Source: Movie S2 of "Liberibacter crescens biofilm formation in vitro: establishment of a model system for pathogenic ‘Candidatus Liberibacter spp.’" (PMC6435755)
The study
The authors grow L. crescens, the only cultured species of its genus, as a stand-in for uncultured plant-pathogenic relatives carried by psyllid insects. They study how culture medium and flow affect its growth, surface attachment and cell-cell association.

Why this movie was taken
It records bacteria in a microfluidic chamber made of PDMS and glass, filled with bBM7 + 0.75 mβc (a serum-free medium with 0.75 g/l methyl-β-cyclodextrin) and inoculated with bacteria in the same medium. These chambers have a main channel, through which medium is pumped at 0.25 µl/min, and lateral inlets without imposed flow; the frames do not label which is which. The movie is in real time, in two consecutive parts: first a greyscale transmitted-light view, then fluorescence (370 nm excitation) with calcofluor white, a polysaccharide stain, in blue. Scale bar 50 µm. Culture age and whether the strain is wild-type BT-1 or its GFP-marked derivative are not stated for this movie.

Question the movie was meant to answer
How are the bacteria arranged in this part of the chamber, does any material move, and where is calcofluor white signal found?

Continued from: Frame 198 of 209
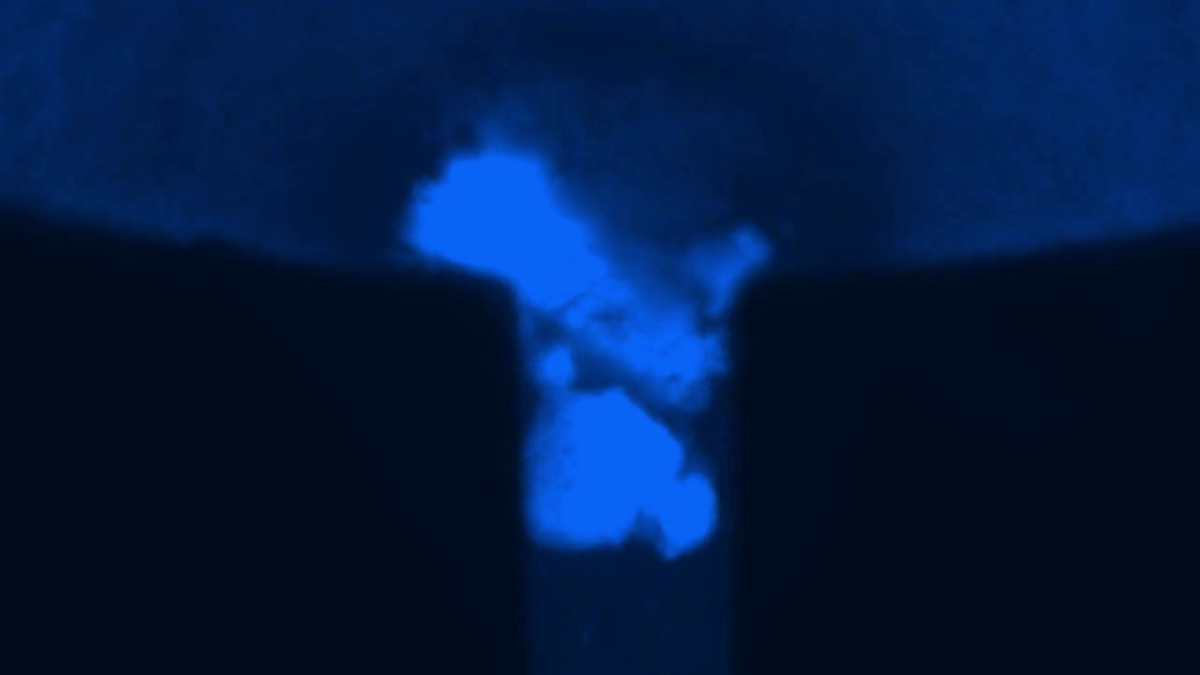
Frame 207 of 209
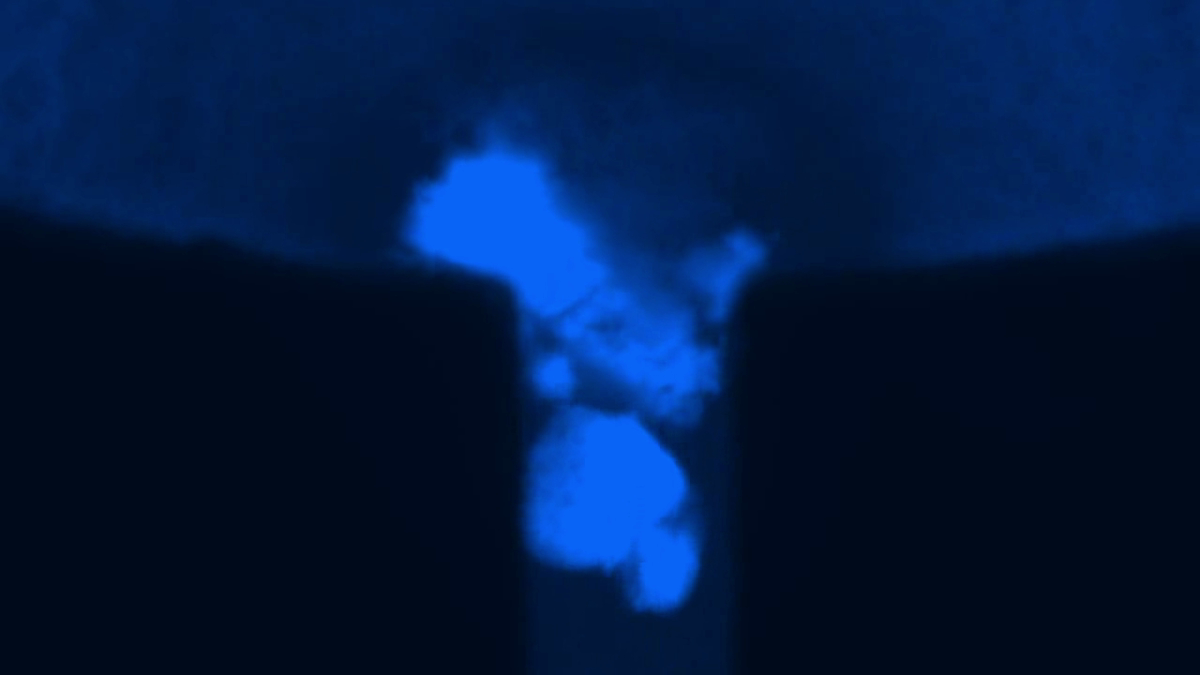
The polymer-rich plug is drawn deeper into the channel again, and its lobe swings out on the bridge like a soft pendant on a flexible hinge. After a nearly still start, both set off together: the larger body moves inward at a fairly steady pace, covering about 10 µm, while the lobe accelerates and travels about 25 µm. The lobe also pulls farther from its wall, to nearly 20 µm, which strengthens the view that the bridge, rather than wall adhesion, holds it. The bridge narrows but survives.

The entrance band and small clump follow by roughly 6 µm, so gaps open between them and the larger body, while the corner clump's outer part stays anchored. The cleft beside that clump does not deepen appreciably under this renewed pull, which again favours a fold or weak junction over progressive tearing. A particle in the medium beyond is swept inward as the plug sets off, so renewed inward pressure or flow is the likely driver. No stained piece visibly detaches, consistent with a cohesive matrix containing calcofluor-binding polymer, though its mechanical role remains untested.

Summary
*Liberibacter crescens* forms a dense layer in the wide compartment, a mass filling the channel mouth, and cohesive aggregates just inside (frame 1). The cells probably transmit force through adhesins and secreted polymer while their attachment to the walls slips. The aggregates rock by 10-20 µm as one body through frame 53, swing about 25 µm toward the wide compartment by 79 and move about 8 µm farther by 90. The mouth mass moves with them, less and less toward its outer fringe.

Fluorescence, running by frame 93, shows intense calcofluor white staining in this moving material. The stained plug advances about 20 µm by 119, rocks by 145, and reverses deeper by 171. By 207 it lies deeper still, with its lobe swung off the wall on a surviving bridge. Particles in the channel medium reverse in step with the plug and at times drift on while it is held. This fits fluctuating pressure or flow acting on a soft, tethered, leaky body, not growth or single-cell motility. Frame numbers are given because the frame rate is unstated.

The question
The movie answers this partly. The arrangement is clear: a granular layer, a mouth mass, and a bridged aggregate and lobe within the channel (frame 1). Movement is clear too: aggregates and much of the mouth mass shift repeatedly as connected material (frames 1-90 and 93-207), and the medium beyond moves with them, while the layer and the outer corner clump stay in place. Calcofluor signal is strong in the aggregate, lobe, small clump, entrance band and both mouth corners. It is weak in much of the outer mouth mass and in the layer, where it is still about twice that of cell-poor medium (frames 93-207). The signal is consistent with β-linked polysaccharide, but the movie does not show its identity, its mechanical role, the source of the flow reversals, or which channel carries imposed flow.

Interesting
First, apparently equally crowded cells stain differently: much of the outer mouth mass is weak beside bright clumps (frames 1 and 93). Polymer production may be local, perhaps flow-dependent, or flow may collect sticky clumps. I am fairly sure of the contrast, unsure of the cause. Unsaturated confocal imaging with a cell stain, plus a dye-penetration control, would test it.

Second, the lobe swings like a pendant without detaching (frames 171-207), suggesting a flexible, polymer-rich bridge, and a cleft at the entrance closes under compression and reopens under tension (frames 93, 145 and 182). The hinging is clear; the polymer's role is a guess. Cellulase or other glucanases, compared with protease and buffer under controlled pressure steps, could separate glucan from protein adhesins.

Third, the plug nearly spans the channel and moves both ways, so it may restrict flow and act as a leaky, movable valve. The leak has some support: a particle drifts about 20 µm inward while the plug holds still (frames 181-195). How much the plug restricts flow is speculative, and some movement could be pump pulsation. Tracer beads and pressure recordings, with and without a plug, would test it.

